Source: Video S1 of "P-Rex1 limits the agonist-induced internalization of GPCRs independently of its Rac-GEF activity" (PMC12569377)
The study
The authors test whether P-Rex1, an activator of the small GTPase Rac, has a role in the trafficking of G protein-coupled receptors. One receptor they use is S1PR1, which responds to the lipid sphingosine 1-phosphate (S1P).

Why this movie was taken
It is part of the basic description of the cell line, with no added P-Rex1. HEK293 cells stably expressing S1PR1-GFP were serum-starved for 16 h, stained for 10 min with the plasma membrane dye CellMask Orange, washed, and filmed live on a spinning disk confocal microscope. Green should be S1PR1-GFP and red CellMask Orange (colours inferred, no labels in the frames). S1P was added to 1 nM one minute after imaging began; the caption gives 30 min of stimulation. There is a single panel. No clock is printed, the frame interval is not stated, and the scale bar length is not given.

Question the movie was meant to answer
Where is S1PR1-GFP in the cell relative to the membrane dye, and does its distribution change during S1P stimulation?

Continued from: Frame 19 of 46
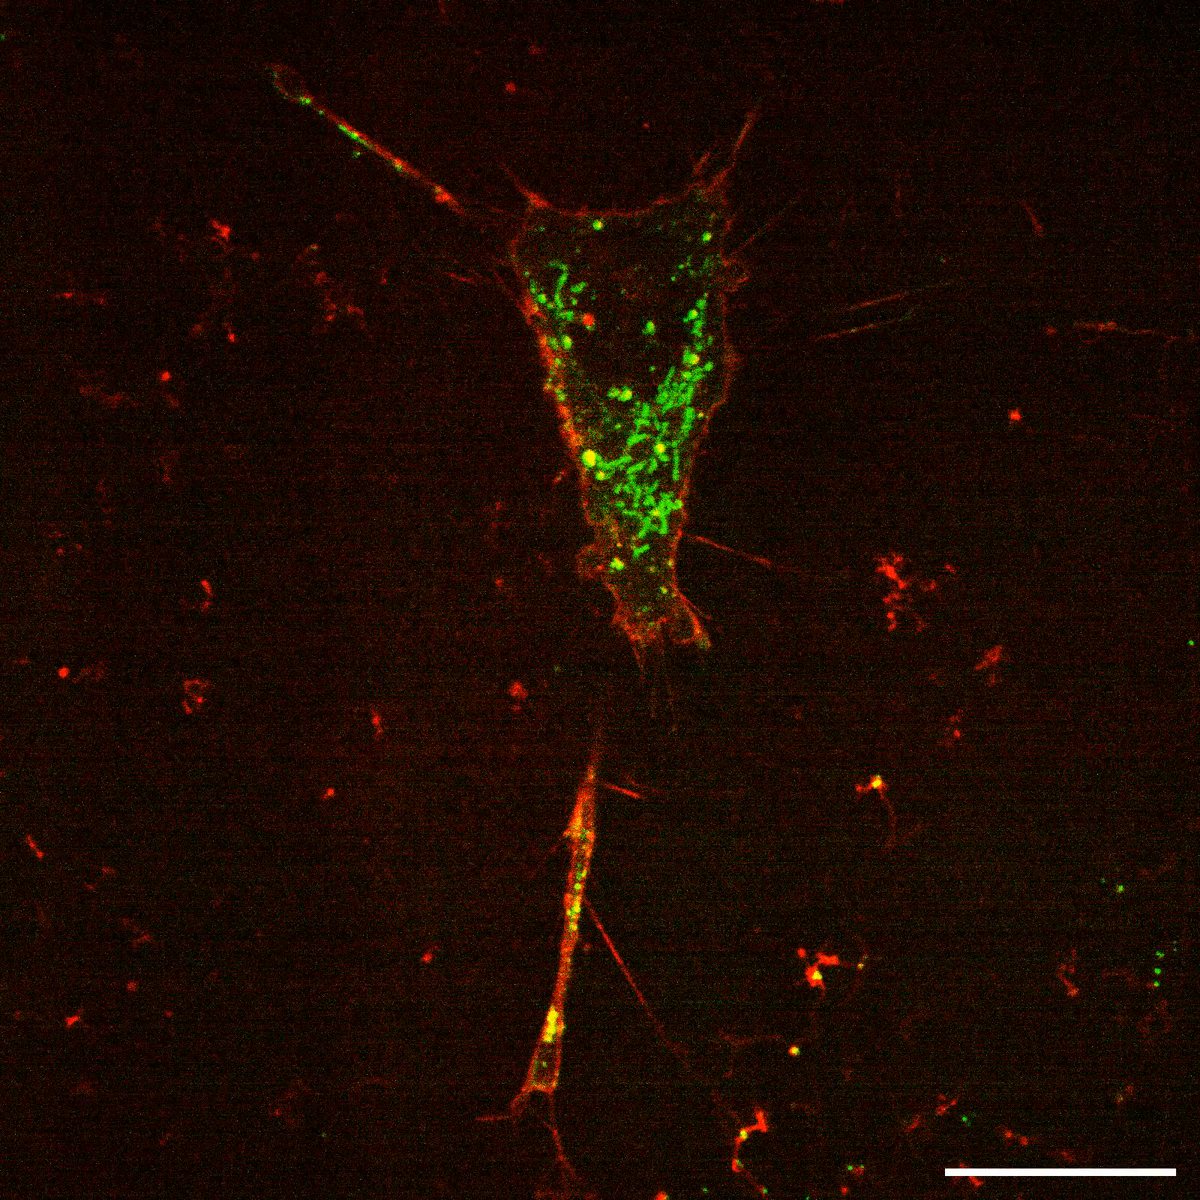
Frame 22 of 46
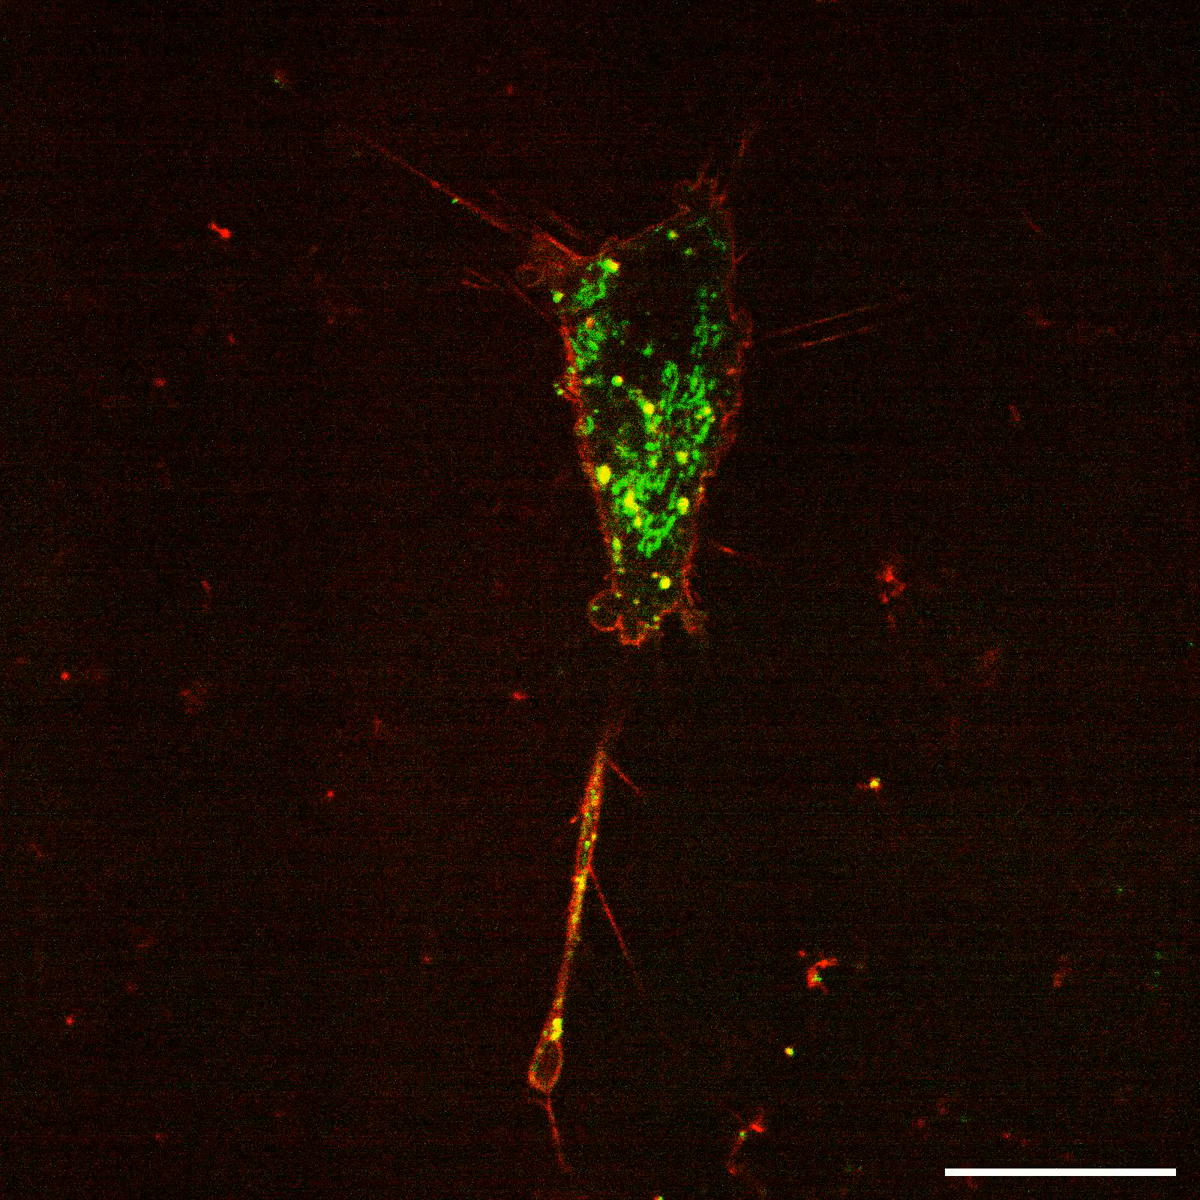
S1PR1-GFP is building up with dyed membrane in endosomes deeper in the cell. Bright, rounded dual-labelled vesicles become larger and more numerous within the store in the last frame step, while the rim remains mostly CellMask. At probably about 11 minutes of S1P, this fits inward transport, clustering and perhaps fusion of receptor already taken up. The higher plane may also reveal some, and continued uptake is not shown, since the rim falls little further. The dye-poor rods still mostly exclude CellMask, so mixing remains limited.

The cell has also pulled in one upper corner. Its position changes little at first, then it jumps inward in the last frame step, leaving crumpled membrane and thin trailing fibres. The rods and endosomes are rearranged throughout the body in the same step, far more than between other neighbouring frames, so the recoil moved the cell's contents as well as its edge. An adhesion probably gave way under the actomyosin tension inferred from the concave edge. The adjoining long process now appears as a thin strand; it may be stretched or partly below the plane.

Blebs at the narrow end swell, withdraw into a tapered tip, then swell again, suggesting repeated cycles of cortical detachment and repair.

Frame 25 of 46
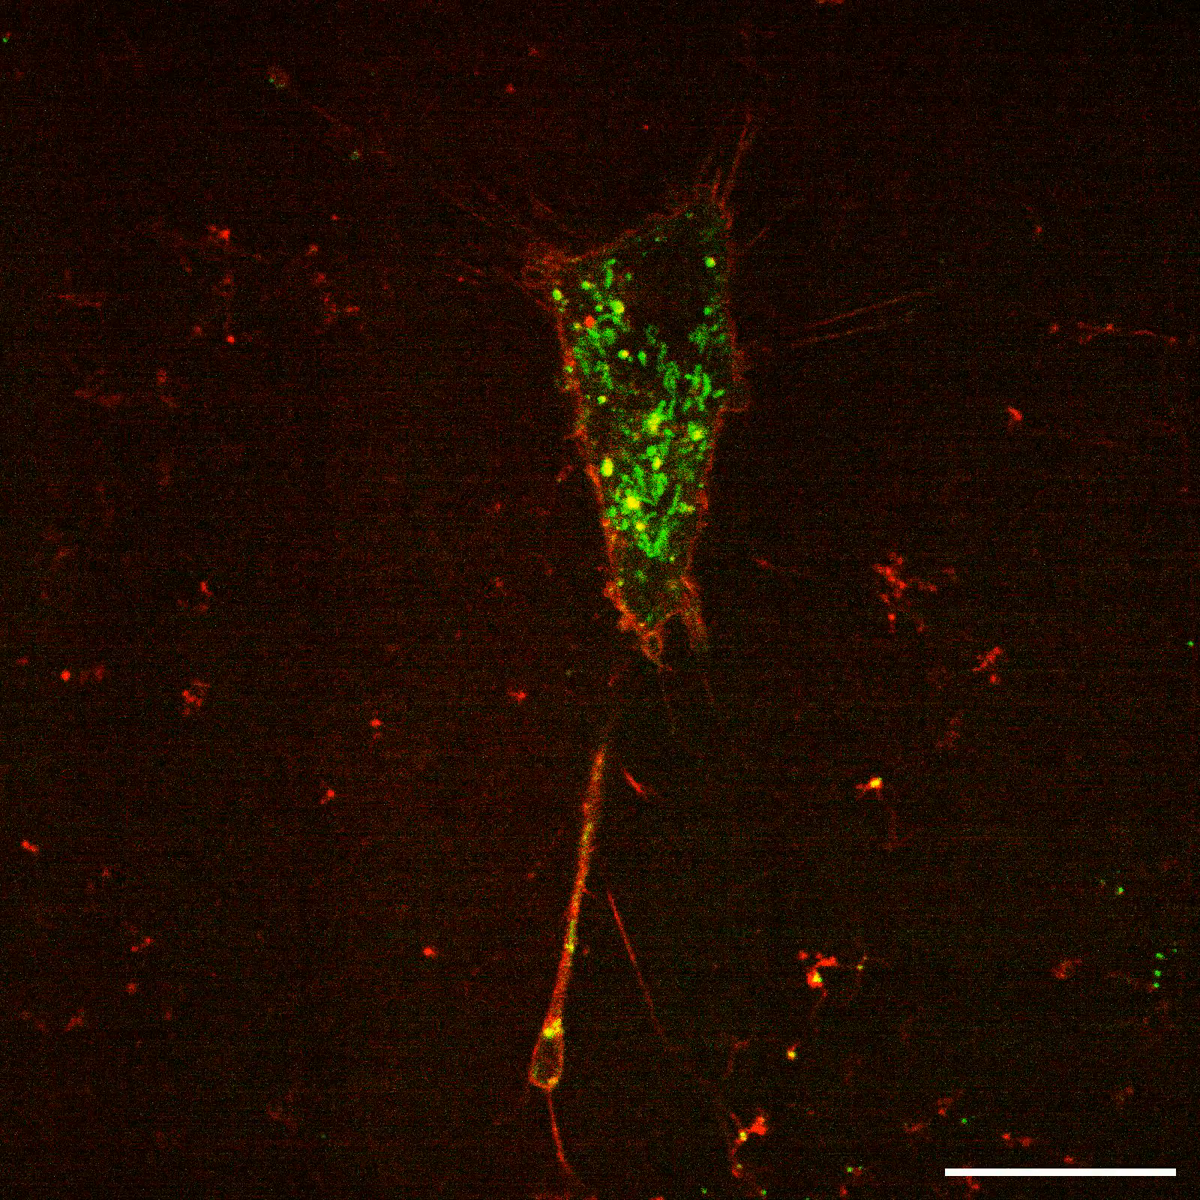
Internalised S1PR1-GFP seems to have reached a holding phase. The larger endosomes carrying receptor and CellMask persist beside and within the store, shifting only slightly, with no clear rise in number, and the rim stays equally receptor-poor at probably about 14 minutes of S1P. Uptake may now be balanced by recycling or onward sorting, which these frames cannot separate. The dual-labelled endosome in the neck stays visible until the last step, then disappears as the plane drops, so it may simply lie above this slice.

The round spot near the upper flank is strongly CellMask-positive but receptor-poor, and stands out more as the plane lowers. It has kept its place on the substrate since before S1P, even when the corner beside it recoiled and the neighbouring rods moved. That makes it probably anchored membrane or shed material at the underside rather than an endosome formed during stimulation. The dye-poor rods shuffle but remain largely unmixed.

At the narrow end, one bleb shrinks while another bulges from the tip and then withdraws to a small ring, so cortical detachment and repair continue. Fine fibres beneath may be retraction fibres, exposed by the lower plane.

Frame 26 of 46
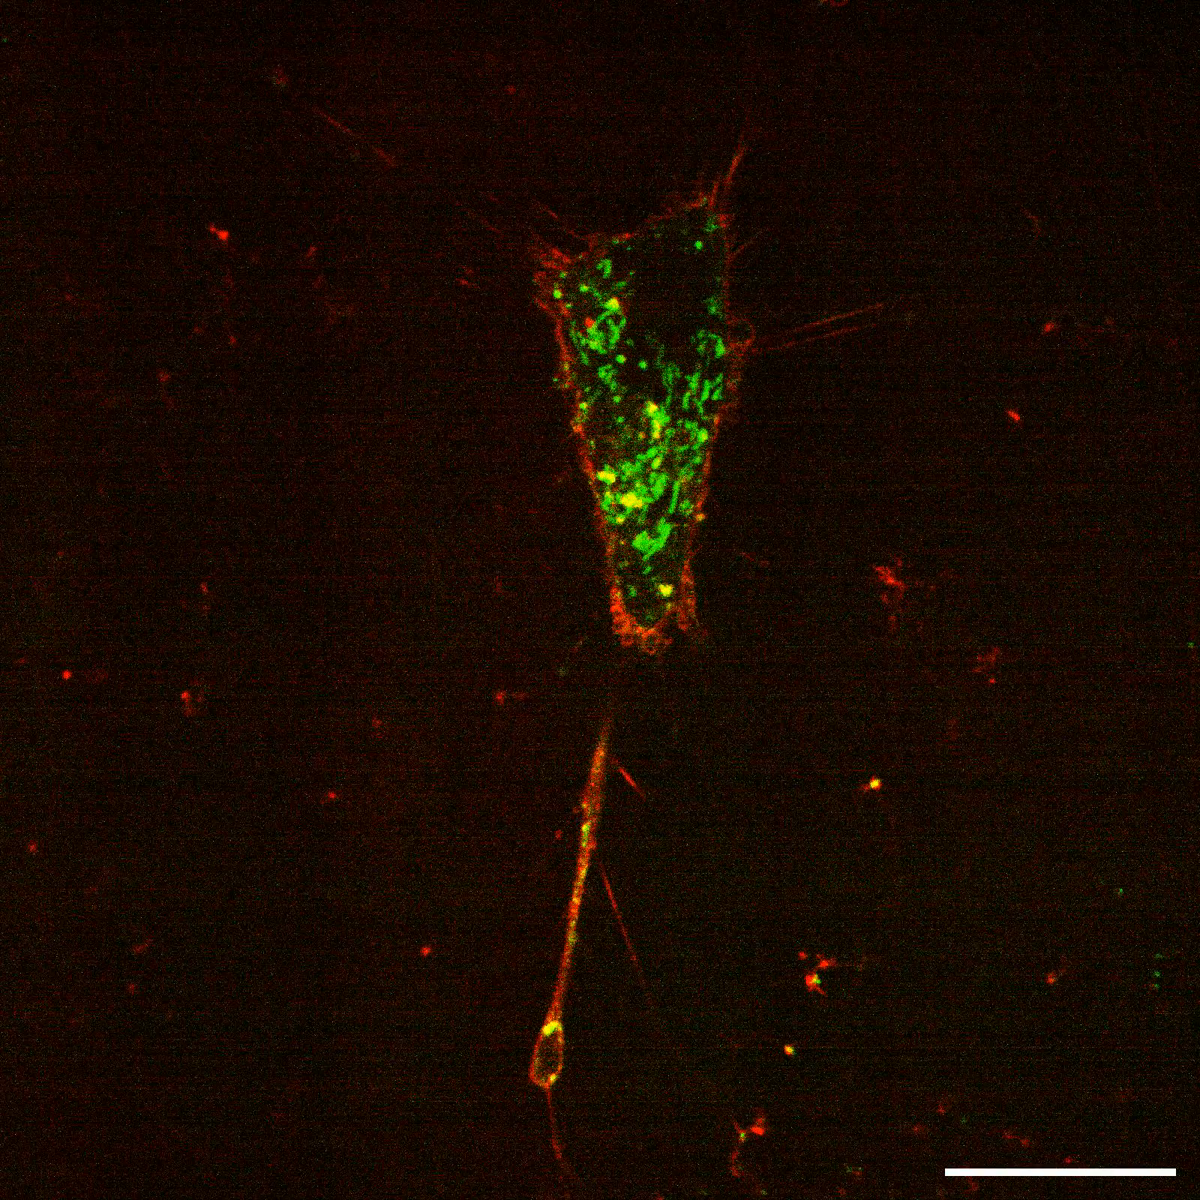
Receptor and dyed membrane stay together in the same endosomes, which still fits a holding phase at probably 14 to 15 minutes of S1P. The neck endosome is back, bright and dual-labelled, as the plane rises and substrate debris dims. This supports its having sat above the previous slice rather than having recycled or been degraded. One endosome near the dye-rich flank has changed from round to elongated, and another within the store now looks stretched or paired; tubulation, tethering or a different slice could each explain this.

The anchored CellMask-rich spot near the upper flank shows no clear receptor signal, even with receptor rods curling close by, as expected if it lies apart from the endosomal system. The rods form tighter clumps and loops, with a compact patch above the neck, but mostly still exclude dye.

At the narrow end, the small ring gives way to a crumpled, dye-rich rim, probably folded membrane left by bleb retraction, though the higher plane contributes.

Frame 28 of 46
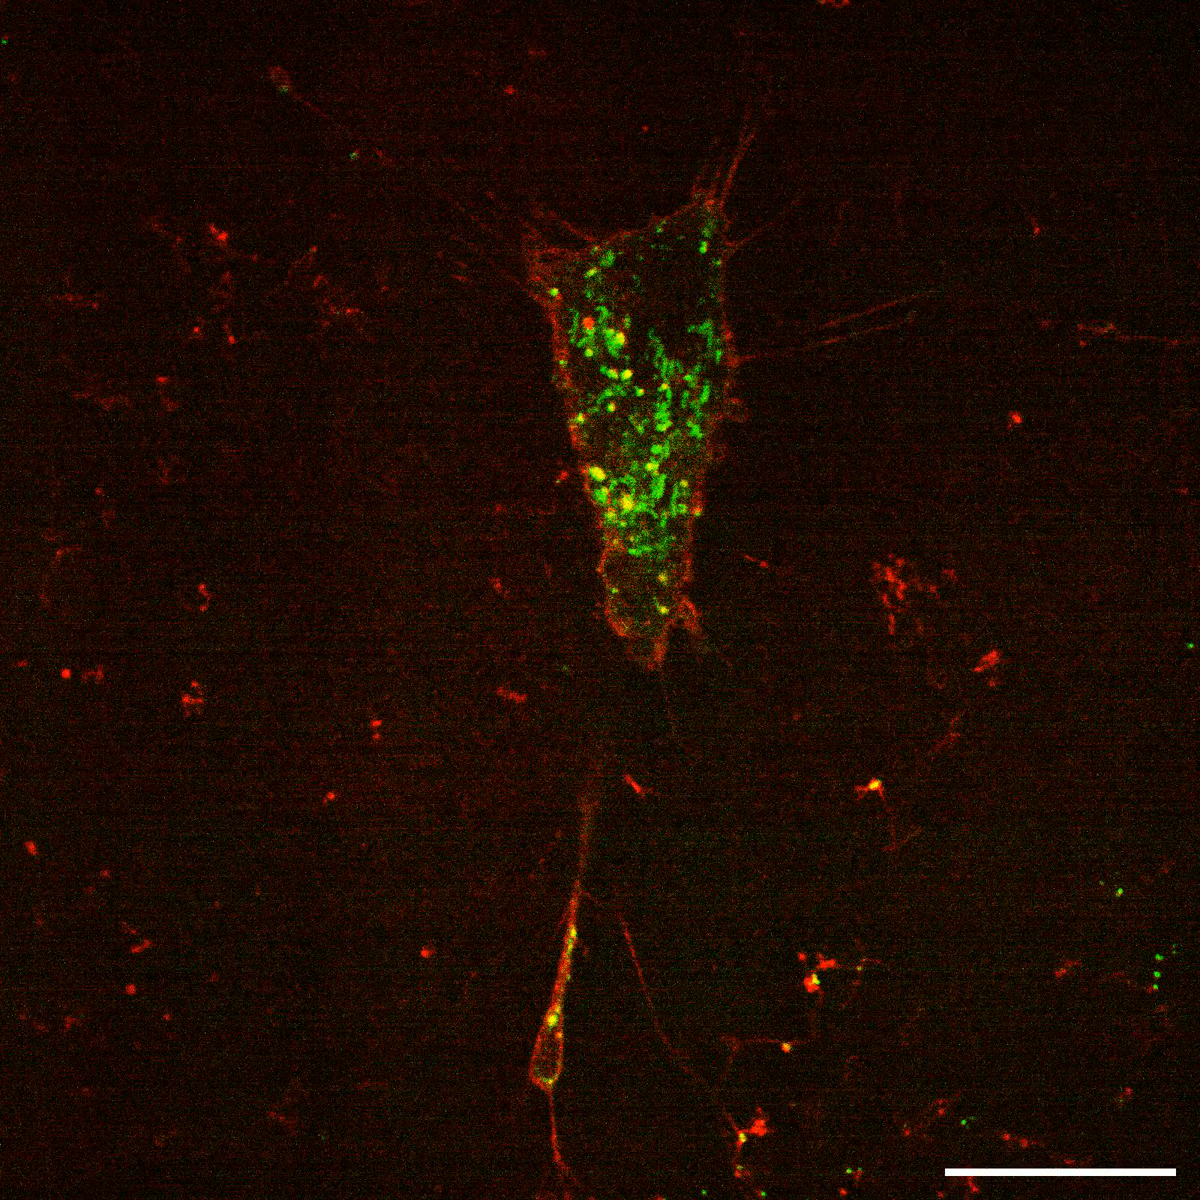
S1PR1-GFP stays with dyed membrane in endosomes at probably about 16 minutes of S1P, still consistent with the holding phase. The large pair beside the dye-rich flank persists, and rounded dual-labelled vesicles stand out more clearly near the upper flank, though the plane has dropped and may simply expose them. In the neck, the single bright endosome is replaced by two smaller ones that remain apart; fission, separation of tethered vesicles or a lower slice could explain this. The anchored CellMask-rich spot still lacks clear receptor.

The dye-poor rods fade from the lower neck, but since they lie above the ventral membrane, this need not mean transport or loss.

The narrow end spreads from a crumpled rim into a smoother outline with a pointed tip and trailing fibre, probably its adhesive underside. The distal process fades progressively toward the body as substrate strands sharpen, supporting an arch above the coverslip, although a break out of view remains possible.

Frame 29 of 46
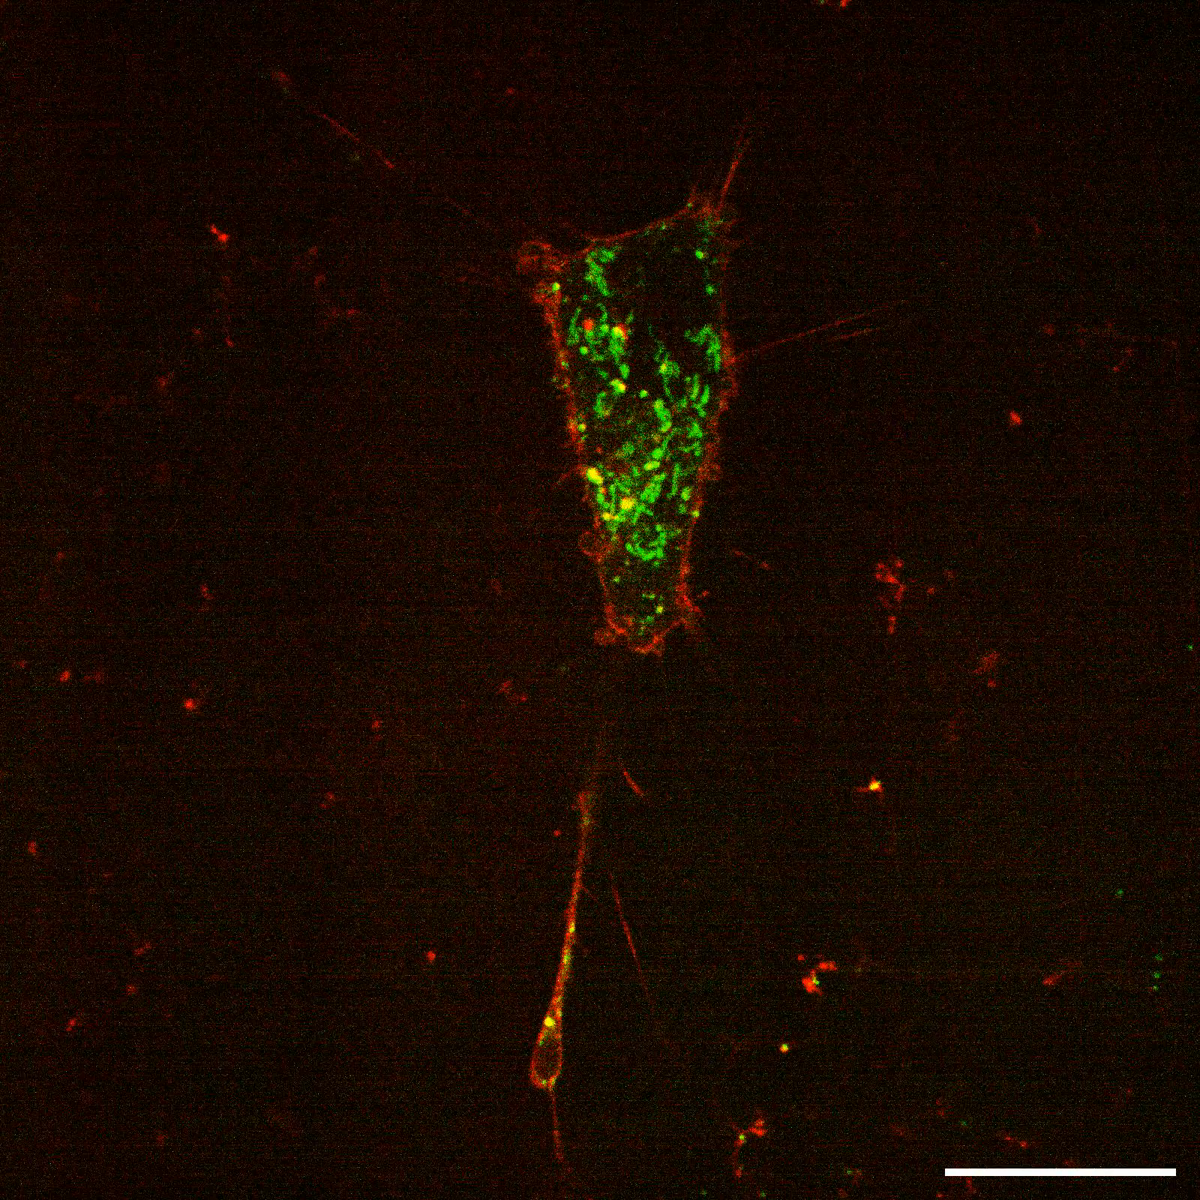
S1PR1-GFP remains with dyed membrane in endosomes at probably about 17 minutes of S1P, with no clear sign of further uptake or return to the surface. The large dual-labelled pair near the flank persists, and the rim is still mostly CellMask. Next to the anchored CellMask-rich spot, an endosome now shows a dye-rich side and a receptor-rich side. Receptor and membrane may be separating into different domains, or two vesicles may be touching; movement between the two channel exposures could also create the offset.

The dye-poor rods sharpen again and form a curved cluster above the neck as the plane rises, so their earlier fading there was probably optical. A dual-labelled endosome also remains in the neck, near several small receptor spots.

Rounded, receptor-poor lobes line the neck flank, the narrow end and one upper corner. They are probably blebs, so cortical pressure seems to persist, although the higher plane may have revealed some. The pointed tip has disappeared, as expected if it belonged to the adhesive underside.

